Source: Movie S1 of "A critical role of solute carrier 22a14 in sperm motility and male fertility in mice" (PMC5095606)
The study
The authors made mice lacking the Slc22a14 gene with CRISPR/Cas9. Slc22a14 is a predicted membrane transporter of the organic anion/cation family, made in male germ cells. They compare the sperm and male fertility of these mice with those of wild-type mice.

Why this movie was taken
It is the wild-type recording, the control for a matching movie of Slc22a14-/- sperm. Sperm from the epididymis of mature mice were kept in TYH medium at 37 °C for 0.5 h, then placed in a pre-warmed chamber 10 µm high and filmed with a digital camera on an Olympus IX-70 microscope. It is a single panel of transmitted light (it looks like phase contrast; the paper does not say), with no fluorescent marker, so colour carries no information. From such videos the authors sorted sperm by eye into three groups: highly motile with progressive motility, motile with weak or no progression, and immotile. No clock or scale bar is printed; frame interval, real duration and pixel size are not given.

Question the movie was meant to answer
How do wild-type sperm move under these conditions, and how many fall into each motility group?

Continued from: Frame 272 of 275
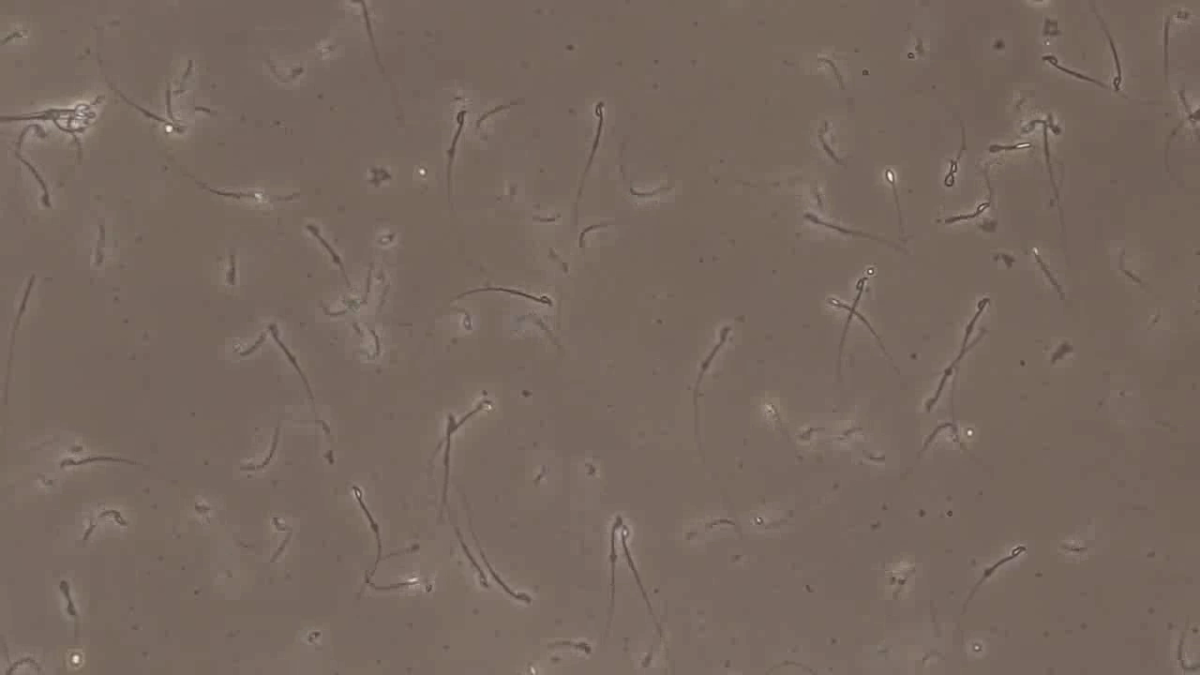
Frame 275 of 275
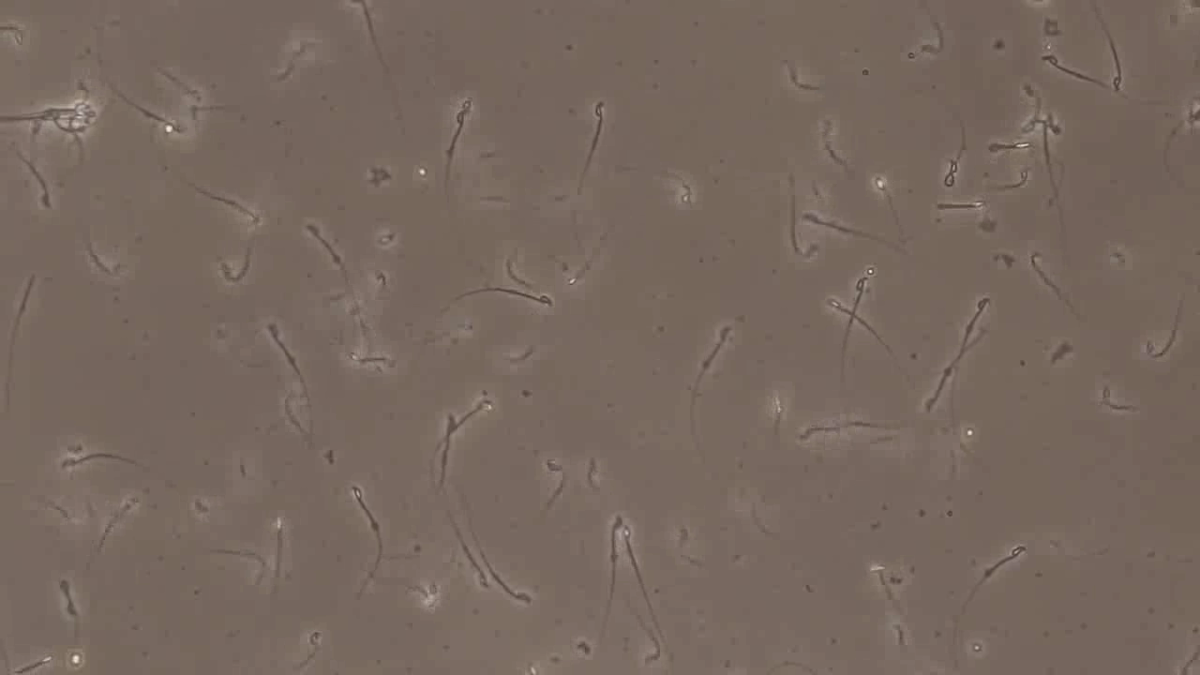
In this last short interval the wild-type axonemes keep working, with the same mixed outcomes. The slow advancer by the branched group edges further headfirst, its tail first bowing, then coming off the neighbouring adherent sperm, and it runs into another motile sperm lying in its path. The two blur together, so the compact shape at the end need not be one foreshortened cell. That again fits weak but directed thrust, now interrupted by contact. On that neighbour's other side, the hooked cell holds its head in place and ends needle-straight and bright-headed, as rolling with a loose hold would predict.

Below the crossed pair, another sperm keeps its head almost fixed while its tail goes from arched to fully extended. Its dynein is bending the tail, so head tethering or weak net thrust explains its staying.

A visitor leaves an upright adherent cell within this interval, and swimmers elsewhere are replaced from view to view, so the progressive group remains active. Most adherent cells do not move; whether they are dead or merely stuck stays unresolved.

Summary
Dynein slides the microtubule doublets of each wild-type sperm tail, bending it into waves whose thrust may carry the cell forward, be lost to a tether or add up to little. With no clock, times are frame numbers. In several head-fixed sperm the same shapes recur about every five or six frames, probably one beat cycle unless faster beating is undersampled.

By frame 36 the population had separated. Travelling sperm replaced one another over tens of frames until frame 275, so activity persisted; most that could be followed gained less than half a sperm length in 15 frames. Several others, about half a dozen in clear view, beat with the head at one spot for most or all of the movie. One turned its head right round a patch of debris between about frames 44 and 148, probably held near its tail, then paused and made part of a second turn. Further cells hovered without clear attachment (85-99, 152-165, 215-240). Some gained ground slowly: one left an adherent sperm at 189 and curved round by 202, and another near the branched group advanced from 228, then swam out and back by 272.

Most of the sharply outlined sperm kept their heads in place throughout. Swimmers crossed or touched them and often left, as at frames 117 and 261. Slow flow carried the round and oval particles and, from about frame 152, a straight sperm tail-first, so displacement alone did not prove propulsion.

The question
This movie answers the question partly. Wild-type sperm showed all three behaviours. The clearest group is the adherent one: comparing frames 1 and 275, roughly three dozen bodies keep their places, but a few of these, including one of the crossed pair, still move their tails, so staying in place is not the same as being immotile. At any moment a similar order of motile cells shared the field. Turnover of travelling cells shows a substantial, probably progressive population; head-fixed and hovering cells show beating without progression.

I cannot give reliable numbers per group. Swimmers enter and leave, tracks break where cells blur or cross, adherent cells are counted continuously, a tethered sperm would be scored as non-progressive whatever its beat, and dead cells cannot be separated from stuck ones.

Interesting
First, more adherent sperm point heads upstream and tails along the particle drift than the reverse (frames 1 and 275), with several exceptions; the slipping straight sperm is oriented likewise. Flow could align head-tethered tails passively, or live cells might have turned upstream, as human and bull sperm do in other work (PMC4031982); in human sperm that turning appears passive (PMC4804285). I am moderately sure of the alignment, unsure of its cause. Reversing controlled flow, with a viability dye, would test it.

Second, poor progression here often looks like a hold rather than a weak motor, and holds can end: the sperm at the curved adherent cell's tail stayed from about 212 to 246, then slid away. In other work, mouse sperm likewise attach loosely to surfaces or each other and later swim off, and a flashing head marks each beat's attempted roll but does not prove a completed one (PMC4354980). I am moderately confident. High-speed continuous tracking on non-stick glass, in a deeper chamber, would separate holding from weak thrust.

Third, several adherent sperm carry a tail swelling, probably a retained cytoplasmic droplet (frames 1 and 228). Droplets might mark immature, less motile cells, but swimmers are too blurred for comparison, so this is a guess. Scoring droplets, viability and motility cell by cell would test it.

